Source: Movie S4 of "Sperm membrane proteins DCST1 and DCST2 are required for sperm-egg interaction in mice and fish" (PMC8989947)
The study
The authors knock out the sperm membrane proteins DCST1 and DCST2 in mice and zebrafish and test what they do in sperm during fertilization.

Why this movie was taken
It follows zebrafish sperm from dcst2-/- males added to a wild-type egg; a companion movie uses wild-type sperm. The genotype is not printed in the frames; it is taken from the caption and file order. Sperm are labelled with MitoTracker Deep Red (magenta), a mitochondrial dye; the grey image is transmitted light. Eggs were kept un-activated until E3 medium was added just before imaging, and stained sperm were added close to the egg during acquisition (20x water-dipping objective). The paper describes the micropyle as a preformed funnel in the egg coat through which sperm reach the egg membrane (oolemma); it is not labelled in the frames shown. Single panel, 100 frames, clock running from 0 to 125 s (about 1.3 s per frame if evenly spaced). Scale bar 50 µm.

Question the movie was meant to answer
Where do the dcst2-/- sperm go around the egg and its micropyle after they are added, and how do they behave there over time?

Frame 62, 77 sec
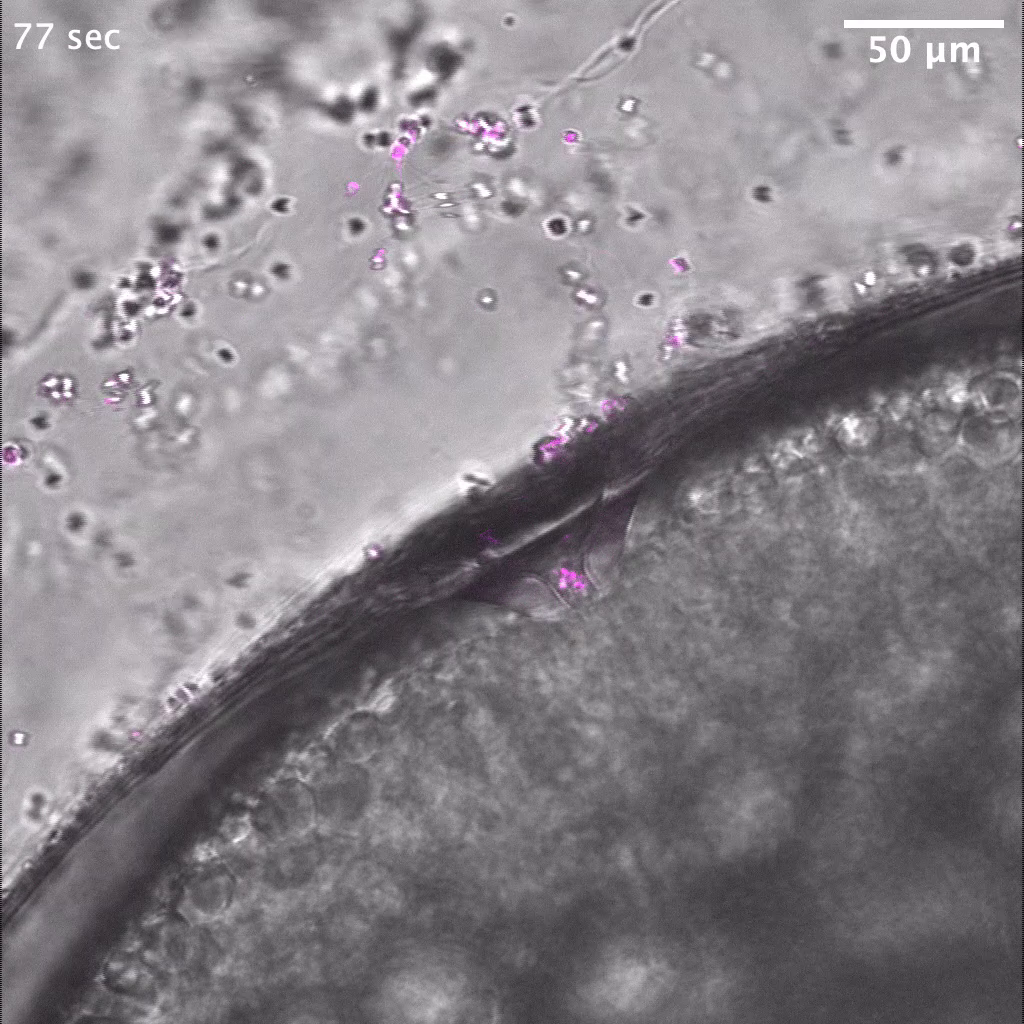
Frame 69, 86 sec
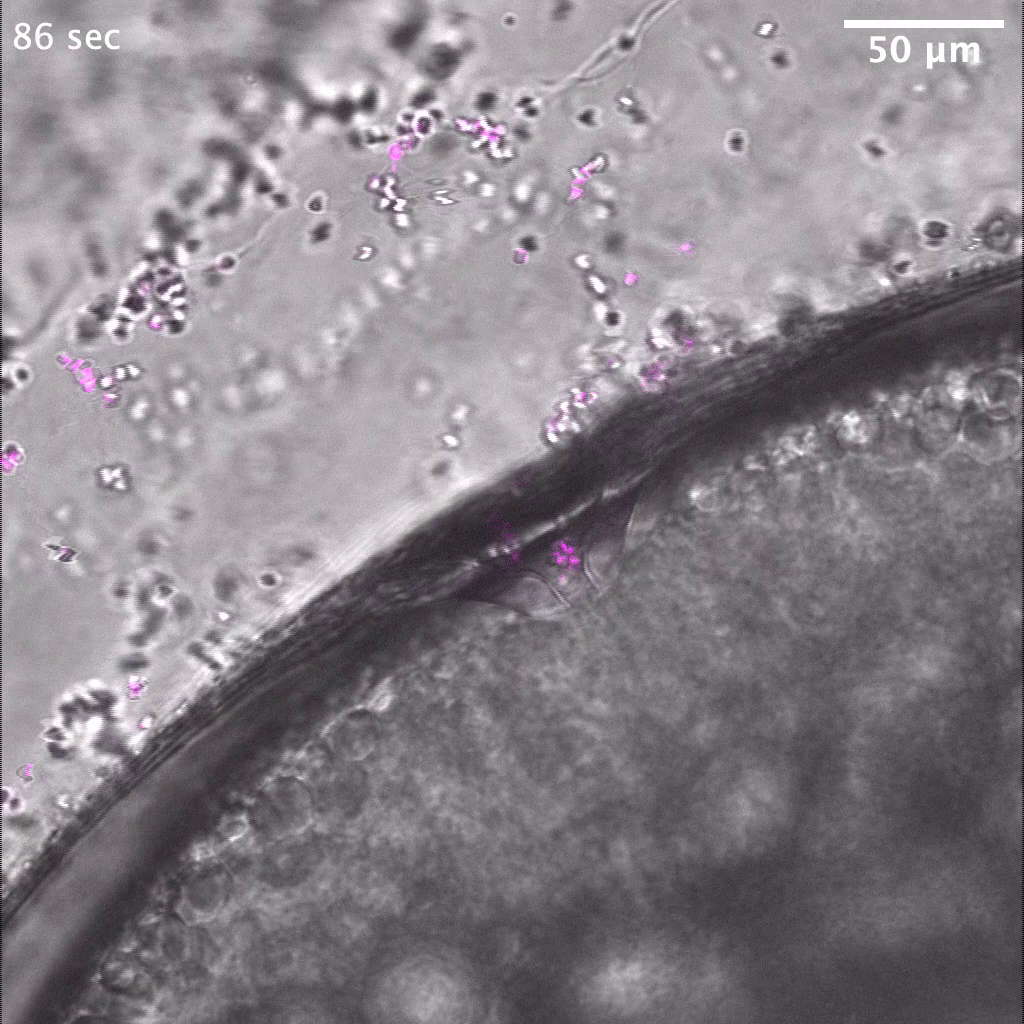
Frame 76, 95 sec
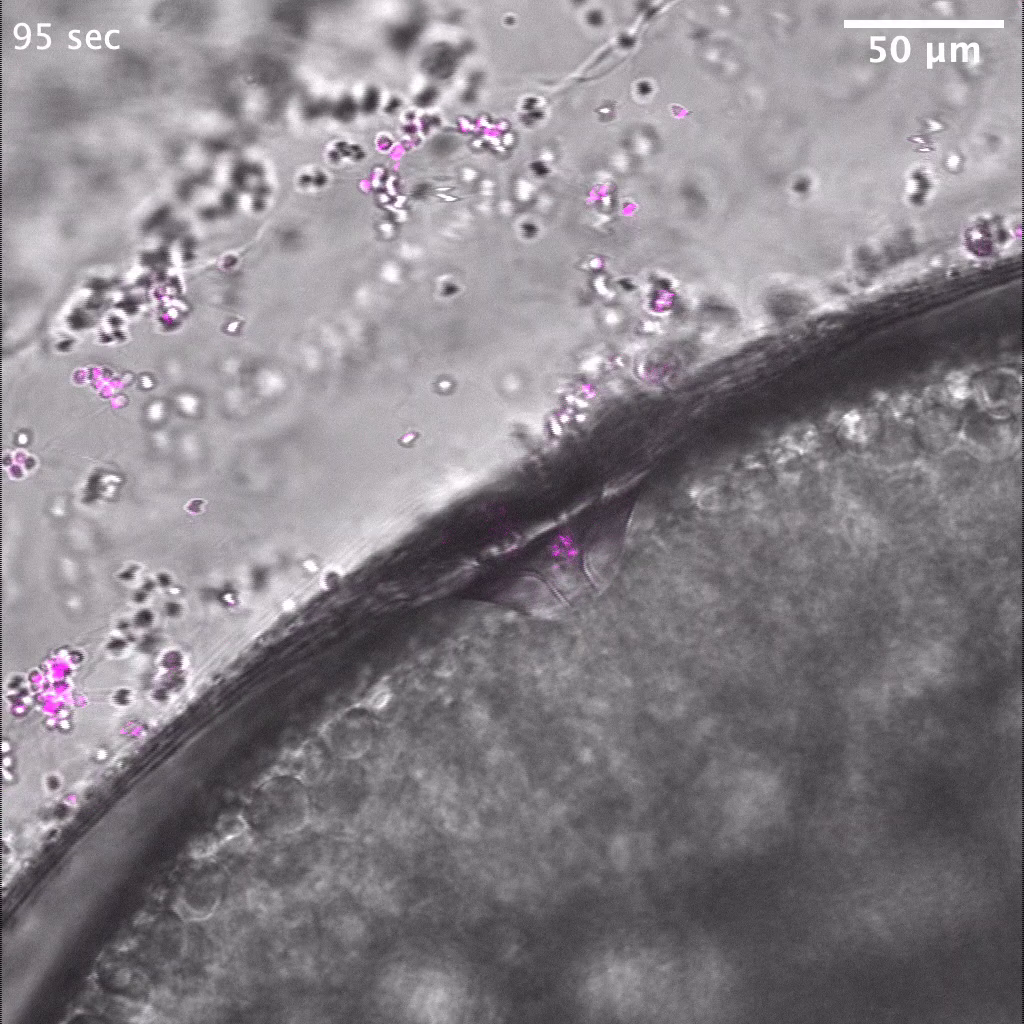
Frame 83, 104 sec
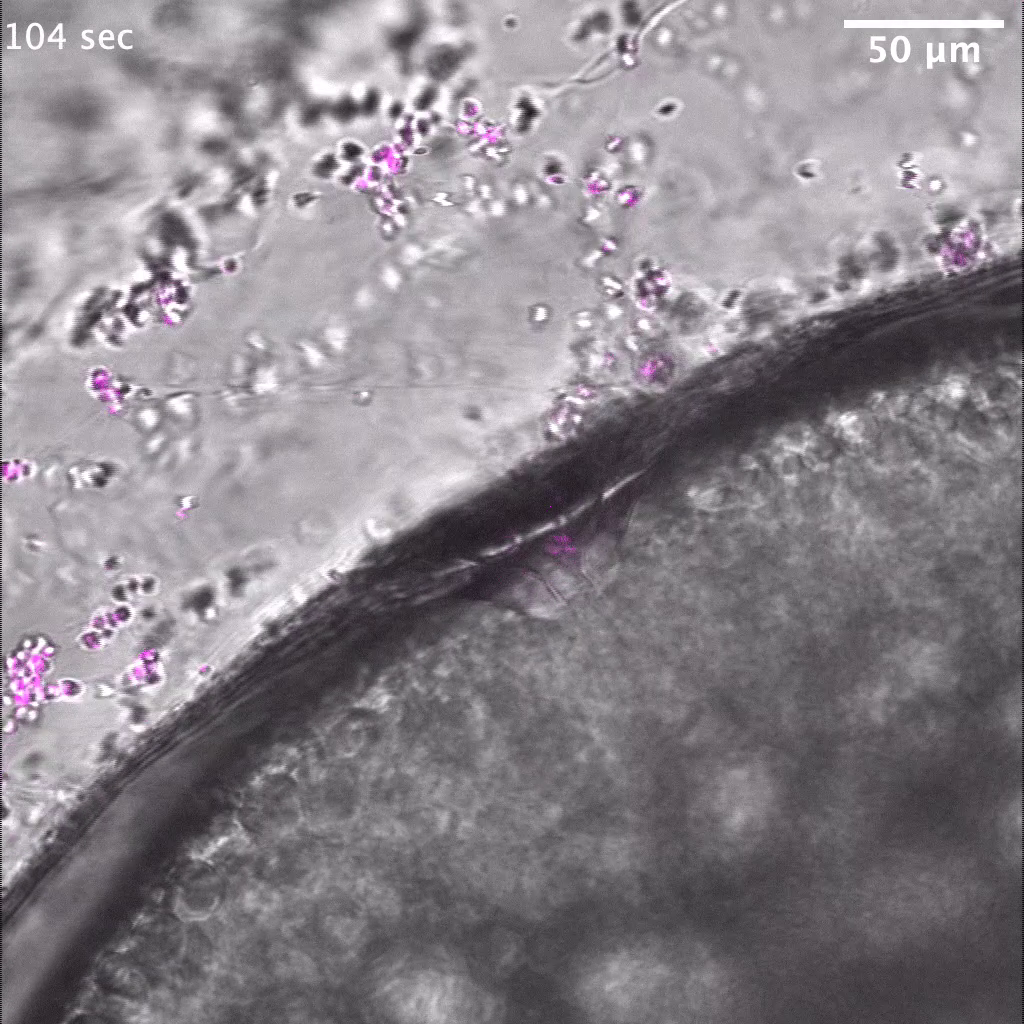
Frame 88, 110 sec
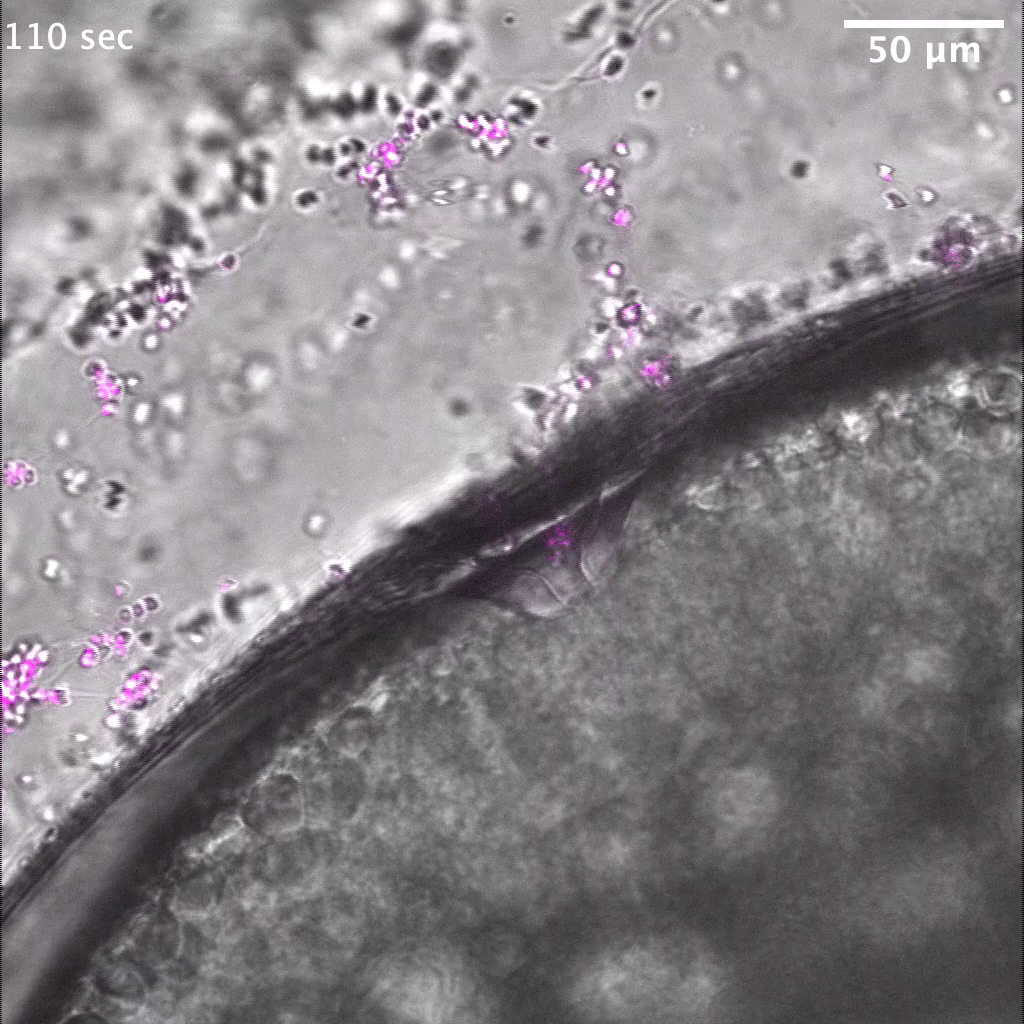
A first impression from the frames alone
The labelled dcst2-/- cluster backs out of the micropyle as one coherent group while sperm outside are still moving. Seen: MitoTracker-positive sperm pack near the inner end until about 74 s. The bright centre then moves outward by roughly 10 µm by about 92 s. From about 88 to 100 s it keeps a recognisable group of four or five spots, while the funnel walls hardly move. Isolated sperm outside still change place during and after the retreat. Waning motility across the whole population is therefore not a sufficient explanation, although the micropyle sperm were activated first and could tire first. Established: DCST2 is needed for sperm-egg interaction, and Spaca6 mutant zebrafish sperm also reach the micropyle and drift away (cited in the notes). Inference: the group looks like a plug of mutually stuck sperm that has lost its anchor or is being pushed, rather than single sperm leaving one by one. Lost anchorage at the oolemma and active expulsion by the egg are different mechanisms.

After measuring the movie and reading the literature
Mutant fish sperm slip back as a group
In the one movie available, zebrafish sperm lacking DCST2 reached the bottom of the egg's entry funnel and about 20 seconds later slid back up it together, whereas normal sperm in one comparison movie stayed packed at the bottom.

Two things must come first. This is one egg with mutant sperm and one with wild-type sperm; no repeat is supplied. And the tests that would settle the cause, beads or dead sperm in the funnel and a flow measurement, cannot be run on these files.

A zebrafish egg is entered through a funnel ending at the egg membrane. In this movie sperm lacking DCST2 find it and reach its bottom; the first labelled one is at the tip at frame 44 and others pack in behind. From frame 60 the group slides back. Measured against the funnel wall its centre travels 11 µm in about 18 s, pauses, and ends about 22 µm from the tip, still in the funnel. No label remains within 6 µm of the tip from frame 68, even at half the detection threshold.

The main step is real: the walls shift well under a micrometre, sharpness is steady and fluorescence is kept. The last few micrometres are less safe, because the whole field is jolted at frames 81-84.

In the wild-type movie the inner edge holds 3.3-4.4 µm from the tip for about 100 s while the pile grows outward. A small early shift of the inner edge occurs with both genotypes, so it means nothing; the difference is what follows.

Do the mutants leave as one body? They leave together, and after frame 62 one simple shift superimposes successive images well (0.85-0.93). But wild-type piles (0.70-0.98) and some clumps outside score as high by the same measure, and the group rearranges as it starts. Joint movement is seen; a plug of sperm stuck to one another is untested.

Sperm outside still change place at 0.60 to 0.50 of spots per frame during the step, slowing mainly later. Exhaustion of the whole population is thus insufficient, but early tiring in the funnel is not excluded.

The simplest account is the authors' own: without DCST2 the sperm do not hold the egg membrane. Their text reports this detachment from this movie, and 12 against 9 binding experiments show the defect on exposed eggs. Sperm lacking SPACA6 drift away likewise.

What moves the group is unknown. The cytoplasm beneath rises only about 1 µm, so it is not a piston. An egg-driven current is possible, but a lone faint sperm that shifted about 2 µm alongside had made most of its outward travel earlier, and a passing brightening of the tip is unexplained.

The observation holds, the plug reading is only partly supported, and the core event is already in print.

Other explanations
1) Outward flow or push from the activating egg, which unanchored sperm cannot resist (about 20%; compatible with lost anchorage). FOR: a lone faint spot farther out shifts about 2 µm outward in frames 60-64 as the cluster moves about 3 µm (n = 1); tip lumen brightens from 0.90 to 1.02 of a nearby reference at frames 66-80 and then returns to 0.90-0.94, origin unknown. AGAINST: most of the lone spot's travel (about 5 µm, frames 52-54) preceded the retreat and it then stood still until 60; cytoplasm about 8 µm below the tip moves only 0.9-1.3 µm in frames 60-80, so no visible piston; no lifting of the chorion was resolved.
2) Early tiring of the sperm in the funnel, then drift (about 12%). FOR: outside displacement falls from 0.60 to 0.50 by frame 75 and 0.30 by 90-95; funnel sperm may have been activated earlier. AGAINST: most of that fall comes after the main step; wild-type sperm stay about 100 s, although tired sperm that are bound would also stay.
3) Focus, drift or jolt (about 3% for the main step; possible for the last few µm). AGAINST: walls nearly still, sharpness and signal kept.

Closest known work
Nearest: PMC8989947 (opened, the source): reports this same detachment in this movie. What is left is descriptive: the labelled sperm in view leave together, at about 0.6 µm/s, with a pause, in one egg. 
PMC8762341 (opened, passages): zebrafish spaca6-/- sperm reached the micropyle in 5/6 recordings and 'drifted away after a few minutes', with defective oolemma binding; different gene, and joint movement is not described in the passages read. Inner canal given as 2.3 µm wide. 
PMC12530800 (opened, passages): mouse sperm in the zebrafish micropyle; micropyle detaches from the egg at 6-7 min; no clump retreat in the passages read. 
PMC11821946 (opened, no keyword match). 
PMC8055269, PMC13482280 (search only): DCST1/2 in mouse and rat.

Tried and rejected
Against the first reading: coherence as evidence of a stuck plug, since the same measure is high in wild-type piles and in some outside clumps. My own earlier statement that early creep off the tip marks the start of retreat, since wild type shows the same. Outside clumps: one was tracked well in two frame pairs, one in four, and a third in only one pair, at the search limit (0.60), so that last value is unreliable. Rejected as the cause of the main step: focus or sample drift; cytoplasm acting as a piston. The overlap measure (IoU) for outside motility is confounded by crowding and was not used. Single sperm in the cluster cannot be resolved. Literature searches on expulsion or outflow gave no direct match; older fish papers are mostly outside the searchable set.

